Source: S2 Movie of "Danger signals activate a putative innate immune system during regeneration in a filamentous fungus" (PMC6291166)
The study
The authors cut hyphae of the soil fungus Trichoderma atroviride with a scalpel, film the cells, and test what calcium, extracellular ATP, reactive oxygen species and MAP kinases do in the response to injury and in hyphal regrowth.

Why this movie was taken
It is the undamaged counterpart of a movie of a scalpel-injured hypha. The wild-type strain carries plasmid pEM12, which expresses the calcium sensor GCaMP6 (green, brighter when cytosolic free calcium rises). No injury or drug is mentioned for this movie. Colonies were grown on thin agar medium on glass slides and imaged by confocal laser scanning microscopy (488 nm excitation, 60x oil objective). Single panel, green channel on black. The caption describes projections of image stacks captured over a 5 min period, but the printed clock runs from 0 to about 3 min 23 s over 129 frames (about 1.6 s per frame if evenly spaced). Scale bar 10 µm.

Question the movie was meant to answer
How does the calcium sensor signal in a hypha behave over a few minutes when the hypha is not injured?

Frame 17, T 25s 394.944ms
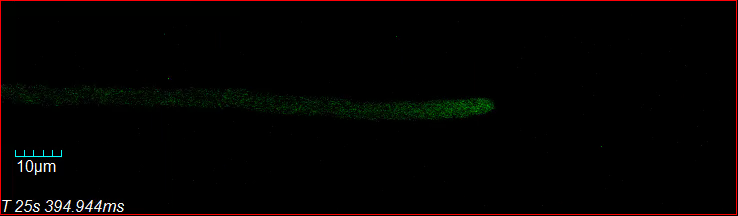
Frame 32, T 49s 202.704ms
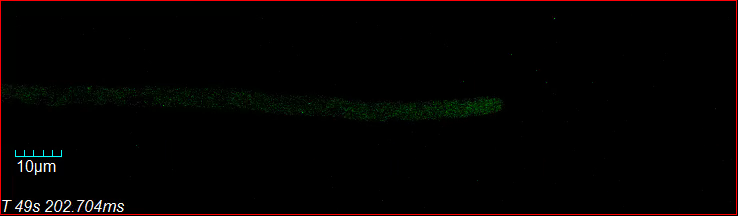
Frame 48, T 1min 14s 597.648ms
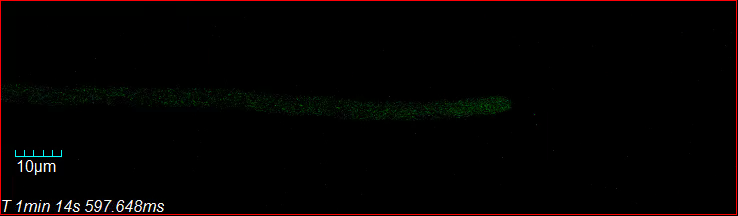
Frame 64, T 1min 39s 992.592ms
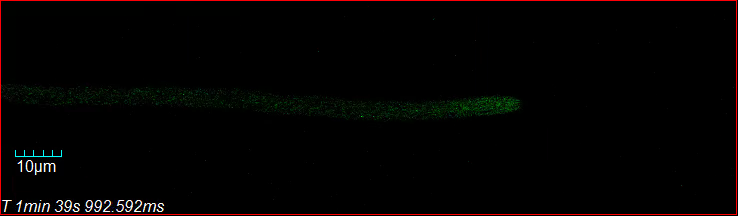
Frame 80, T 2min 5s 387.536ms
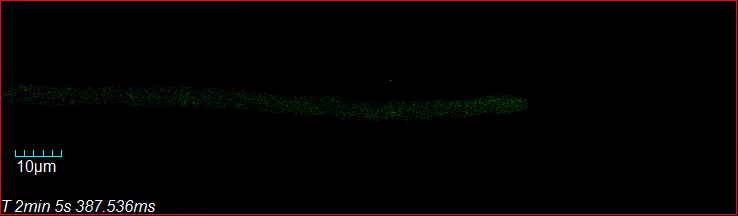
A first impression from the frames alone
Irregular calcium transients confined to the growing tip of an uncut hypha. GCaMP6 at the apex rises and falls several times (peaks near 28, 36-41, 57, 100 and 117 s), by about 40-60% and nearly twofold for the largest, while the older shank does not brighten with it. The bright scans at frames 26, 37, 64 and 74 stand against dim neighbours at frames 30, 41, 59 and 70. Recovery after each low argues against bleaching, and the unresponsive shank argues against a detector change. The gaps of about 12-43 s do not look like a clock. Bursts of entry through apical channels or local store release, ended by pumps, would explain it (inference). The uninjured baseline is therefore not flat, and small injury effects at tips need this as their reference.

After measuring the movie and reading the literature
Calcium pulses at uncut fungal tips
In 4 of the 5 uncut fungal tips that could be measured, a calcium sensor brightened and dimmed within seconds at the growing end while older parts of the thread did not, and in the one field with several tips three of them flashed at different times.

First, what cannot be tested: no inert protein, ratiometric sensor or blocker was filmed on uncut tips. That the light reports calcium rests on the sensor; where calcium comes from is open.

What is seen. I tracked one advancing tip in the main movie and measured brightness at fixed distances behind it. Six peaks look plausible. Under a strict test, where a rise must clear the lows on both sides by 1.3-fold, three survive, near 37-40, 100 and 117 s, all in the front 10 µm. None of eight windows from 10 to 90 µm behind passes at any time. The peaks at 29 and 57 s are shoulders no clearer than shank noise in that test, and the one at 6 s is partly shared with older regions. The added light reaches about 11-13 µm behind the tip at half height, and the two isolated pulses last about 3 and 6 s. The whole hypha also loses signal slowly, and a dip near frame 93 affects all of it.

The companion movie gives the best control. Before the cut it shows four tips. Three of the four exceed every one of 47 placebo windows on older hypha, peaking at frames 8, 11 and 16; the upper tip does not. Thus 4 of 5 uncut tips pulse. The lower and right tips move oppositely (-0.68), and lower and middle branches are unrelated (-0.19). A change of laser, detector or stage focus would move them together. Against independence, the right and upper branches lean the same way (0.56 raw, 0.25 detrended), and there are only 21 frames. Tips bobbing separately in depth remain possible; a weak link of width with brightness (0.35) points that way, but the short, long-reaching pulses do not.

I conclude that these are probably local calcium transients at apices. Pulses were not linked to steps of growth. Growth slowed from 5.3 to 2.9 µm/min as pulses ceased, in one hypha that may have suffered from light. Fig 1A's bright apex, absent with BAPTA, hints at outside calcium, from single stills.

The source paper uses the movie beside its injury spike, and its averaged measurement sits about 80 µm behind tips. All its calcium figures, 1 and 3, were opened. Calcium pulses at tips are known in Arthrobotrys and, by citation, Aspergillus. New here are the species and one sister-branch pair out of step. The much larger injury spike is not threatened; small tip effects need this moving baseline.

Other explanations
1. Each tip bobbing in depth: about 6-8%. For: weak width/signal correlation 0.35 in the main movie, which goes against my reading. Against: 3-6 s pulses over more than 10 µm, tips out of phase in S1. No z-data, so not excluded.
2. Laser, detector or stage focus: under 2% for the firm pulses; shank windows flat, S1 tips out of phase. A shared change does explain the dip near frame 93; bleaching likely contributes to the slow fall.
3. Sensor or organelle accumulation at the apex: about 4%; no inert-protein control.
4. pH or autofluorescence: about 2%; not testable here.
5. Real calcium rises provoked by imaging light rather than spontaneous: 10-15%; not testable here.

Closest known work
Nearest paper opened: PMC10522335, Arthrobotrys flagrans, R-GECO pulses at hyphal tips with period 104±33 s during the pre-fusion dialogue, absent with EGTA; it calls oscillation with calcium a well-described feature of tip extension and describes uncoordinated growth between hyphae before dialogue. Same: pulses at tips, timing differing between hyphae. Differs: species, sensor, mostly interacting tips.
Likely closest of all, not readable: Takeshita et al. 2017 PNAS (PMC5465874, tried), Aspergillus nidulans calcium pulses with stepwise extension; known here only as described in PMC10522335, PMC7617832, PMC8092280 and PMC10653887.
PMC7617832 (opened): A. fumigatus GCaMP6, waves more commonly from tips and uneven timing between germlings, under high calcium. PMC10653887 (opened): Candida albicans resting cells, 5-6 s spikes dependent on external calcium. PMC4860496 (opened): mentions unpublished calcium oscillations in A. nidulans. PMC8092280 (opened): cites pulsed influx. PMC12069525, Trichoderma reesei (opened): no calcium matches. PMC13075794 (opened): a protein oscillation, not calcium.
Left as new: Trichoderma as the species, uncut GCaMP6 baseline, and one pair of sister branch tips out of step.

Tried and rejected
Coupling of pulses to steps of extension: best correlation 0.45, phase-randomised p=0.29, and p=0.71 with a second edge measure, so not shown. Periodicity: too few firm pulses. First reader's five peaks: three survive a strict two-sided test, frames 19 and 37 do not, frame 5 not counted. Earlier wrong scale of 5.7 px/µm replaced by 4.6; window statistics in a check failed (NaN) and were redone. Post-injury brightness changes in S1 were not pursued.

